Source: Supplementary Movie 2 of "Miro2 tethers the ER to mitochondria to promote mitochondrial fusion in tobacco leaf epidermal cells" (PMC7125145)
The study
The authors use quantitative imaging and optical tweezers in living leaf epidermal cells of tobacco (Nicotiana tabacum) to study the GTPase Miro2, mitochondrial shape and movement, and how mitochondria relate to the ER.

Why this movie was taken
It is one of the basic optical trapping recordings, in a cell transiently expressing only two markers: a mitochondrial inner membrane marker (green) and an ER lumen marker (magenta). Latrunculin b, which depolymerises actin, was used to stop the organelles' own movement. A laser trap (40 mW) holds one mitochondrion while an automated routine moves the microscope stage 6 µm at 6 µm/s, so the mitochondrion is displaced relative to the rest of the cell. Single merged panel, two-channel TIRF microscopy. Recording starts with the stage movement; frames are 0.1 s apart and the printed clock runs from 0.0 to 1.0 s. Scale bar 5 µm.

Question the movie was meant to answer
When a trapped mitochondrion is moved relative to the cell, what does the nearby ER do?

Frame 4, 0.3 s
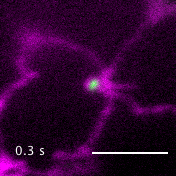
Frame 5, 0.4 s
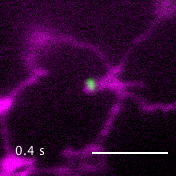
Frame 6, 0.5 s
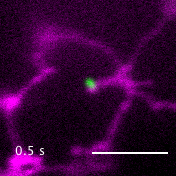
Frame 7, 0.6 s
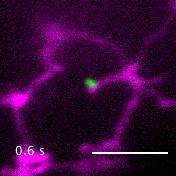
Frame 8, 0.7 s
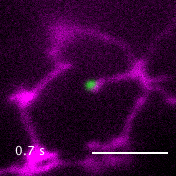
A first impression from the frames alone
One mitochondrion draws a several-micrometre ER tubule through a contact that narrows to its trailing side, with actin depolymerised. Seen: the mitochondrion starts inside a bright ER body. As the cell moves past it, one lumen-filled tubule extends from that body to the mitochondrion. From about 0.5 s the leading side looks bare, and by 0.7-0.8 s only a trailing spot still overlaps. Established: in untreated plant cells actin and myosin supply much of the force for ER tubule extension. Inference: a passive pull at a small load-bearing contact is enough to make a tubule, and most of the initial overlap was probably mere proximity. Enclosure in an ER pocket should leave membrane on the leading side. Direct trapping of ER should keep the ER tip at the trap, but the tip falls behind.

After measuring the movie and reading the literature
Trapped mitochondrion pulls ER that gradually slips behind
In one recording, a laser-held mitochondrion draws out a strand of endoplasmic reticulum as the plant cell is moved past it, while the visible overlap shrinks from the whole mitochondrion to its rear edge and then to almost nothing within one second.

What cannot be shown comes first. There is one lasting pull (Movie 2), no empty-trap control, no ER membrane marker and no force reading. The tether, the contact area and the claim that a small contact bears the load are therefore untested.

The observation holds. One mitochondrion is held in the trap while the cell is carried past it by 5.4 µm in even steps. It starts fully overlapped by a bright ER body; a single ER strand then forms behind it and spans 4.8 µm by the last frame. Overlap is complete to 0.4 s, about 60-70% at 0.5-0.7 s, 18% at 0.8 s and none at 1.0 s. The first reader's timing is slightly early: the leading side thins from 0.4-0.5 s but is bare only from 0.8 s. Bleed-through is excluded, since the bright mitochondrion carries no ER signal at the end.

Following is imperfect. An ER swelling stops about 3 µm from the junction over the last three frames while the mitochondrion moves on by a micrometre, joined or nearly joined by a fading taper. The ER front still advances, 0.47-0.68 µm between frames 9 and 11 depending on threshold, but the mitochondrion advances 1.04 µm. In Movie 3, where the mitochondrion detaches, the ER front falls back instead, though that ER is dimmer. This favours a thin connection persisting in Movie 2, at about 70%. Against it stand zero overlap in the last frame, the stalled swelling and a final gap near the resolution and registration limits.

The best reading is a passive pull by an attached mitochondrion, with contact that peels or rotates to the rear. Direct trapping of ER is unlikely: ER lags the trap, is left behind in Movie 3, and could not be trapped in earlier work. A lumen-filled pocket is disfavoured because an ER-embedded mitochondrion in Movie 3 reads fully covered; a lumen-poor sheath is not excluded.

Most of this is in the source paper. Fig. 1a uses this movie as its example of ER following, and 78% of 64 marker-only mitochondria behaved so. Fig. 4 and Supp Fig. 4 plot only following against unhooking. The nearest precedent opened is trapped Golgi bodies, where ER tips followed with a gap in 4 of 53 tether-mutant events and 0 of 45 controls. What is left as new is the time course in one mitochondrion: an event shown as attached may be failing. The recorded seconds after the stage stops, and an ER membrane marker, would settle it.

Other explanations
1. Contact lost by 0.9-1.0 s with ER trailing by drag: about 25-30% as end state. For: zero overlap, stalled swelling, front slower than mitochondrion. Against: front still advances, unlike Movie 3. Trap displacement does not decide: +0.05 to +0.16 µm in frames 9-11, but the free mitochondrion in Movie 3 varies as much (0.23, 0.36, 0.09).
2. Fixed one-sided contact rotating to the rear: probably contributes. ER direction goes from -66 to about +20 degrees (frames 5-10), the mitochondrial axis turns the same way, but elongation is only 1.2-1.5. Rotation alone does not explain overlap falling from 0.69 to 0.
3. Direct trapping of ER: about 5%. ER edge falls behind the trap; Movie 3 leaves ER behind with the same routine; earlier authors could not trap ER membranes (different setup in part). Not tested here at 40 mW.
4. Enclosure in a lumen-filled ER pocket throughout: disfavoured; an ER-embedded mitochondrion in Movie 3 reads fully covered in 6 of 6 frames. It lies in much brighter ER, so a thin or lumen-poor sheath is not excluded.
5. Bleed-through, misregistration or channel lag: a constant offset cannot produce a 1.27 µm change in edge position; cameras are synchronised. The final 0.2 µm gap is not secure (registration estimates disagree, up to 0.24 µm).
6. Tip leaving the TIRF field: a neighbouring strand does not dim, but local tilt of the tip is untested.

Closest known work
Nearest opened paper apart from the source: PMC5853478 (Osterrieder 2017, opened at passages). Trapped Golgi in Arabidopsis with latrunculin B: ER remodelling follows in 41 of 45 control events; ER could not be trapped; in AtCASP-ΔCC the ER tip followed with a visible gap in 4 of 53 (0 of 45 controls), 0.62-1.33 µm centre to tip in one series. Same: organelle draws ER, tip can lag. Differs: organelle, and lagging mainly with a disrupted tether. 
PMC7125145 (source, opened): same movie, same main conclusion; no time course of overlap.
PMC4809892 (review, opened): summarises Sparkes 2009 (trapped Golgi remodel ER) and Gao 2016 (automated peroxisome-chloroplast trapping).
PMC5216105 (review, opened at passages): ER pulled through trapped Golgi and chloroplasts; model of ER pulled by a tethered organelle.
PMC11318672 and PMC9513094 (abstracts only): mammalian mitochondria hitchhiking on ER; plant ER-mitochondrial contact proteins.
Sparkes 2009 and Gao 2016 were not read.
Left as new: the overlap time course, stalled swelling and lagging tip for one mitochondrion.

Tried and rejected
Trap displacement as force: +0.28 µm by frame 4, drop to +0.10 at frame 5, but Movie 3 swings similarly when free. Channel registration from the dark hole left in ER: estimates disagree. Mitochondrial axis as a marker of sliding: too round. An early threshold-50 reading suggested a stationary tip (4.32, 4.30 µm); with noise resampling it advances 3.97, 4.29, 4.44 µm, so that reading was partly a single-pixel effect. First Movie 3 tip measurement crashed at frame 10 after ER left the window; replaced in checks.

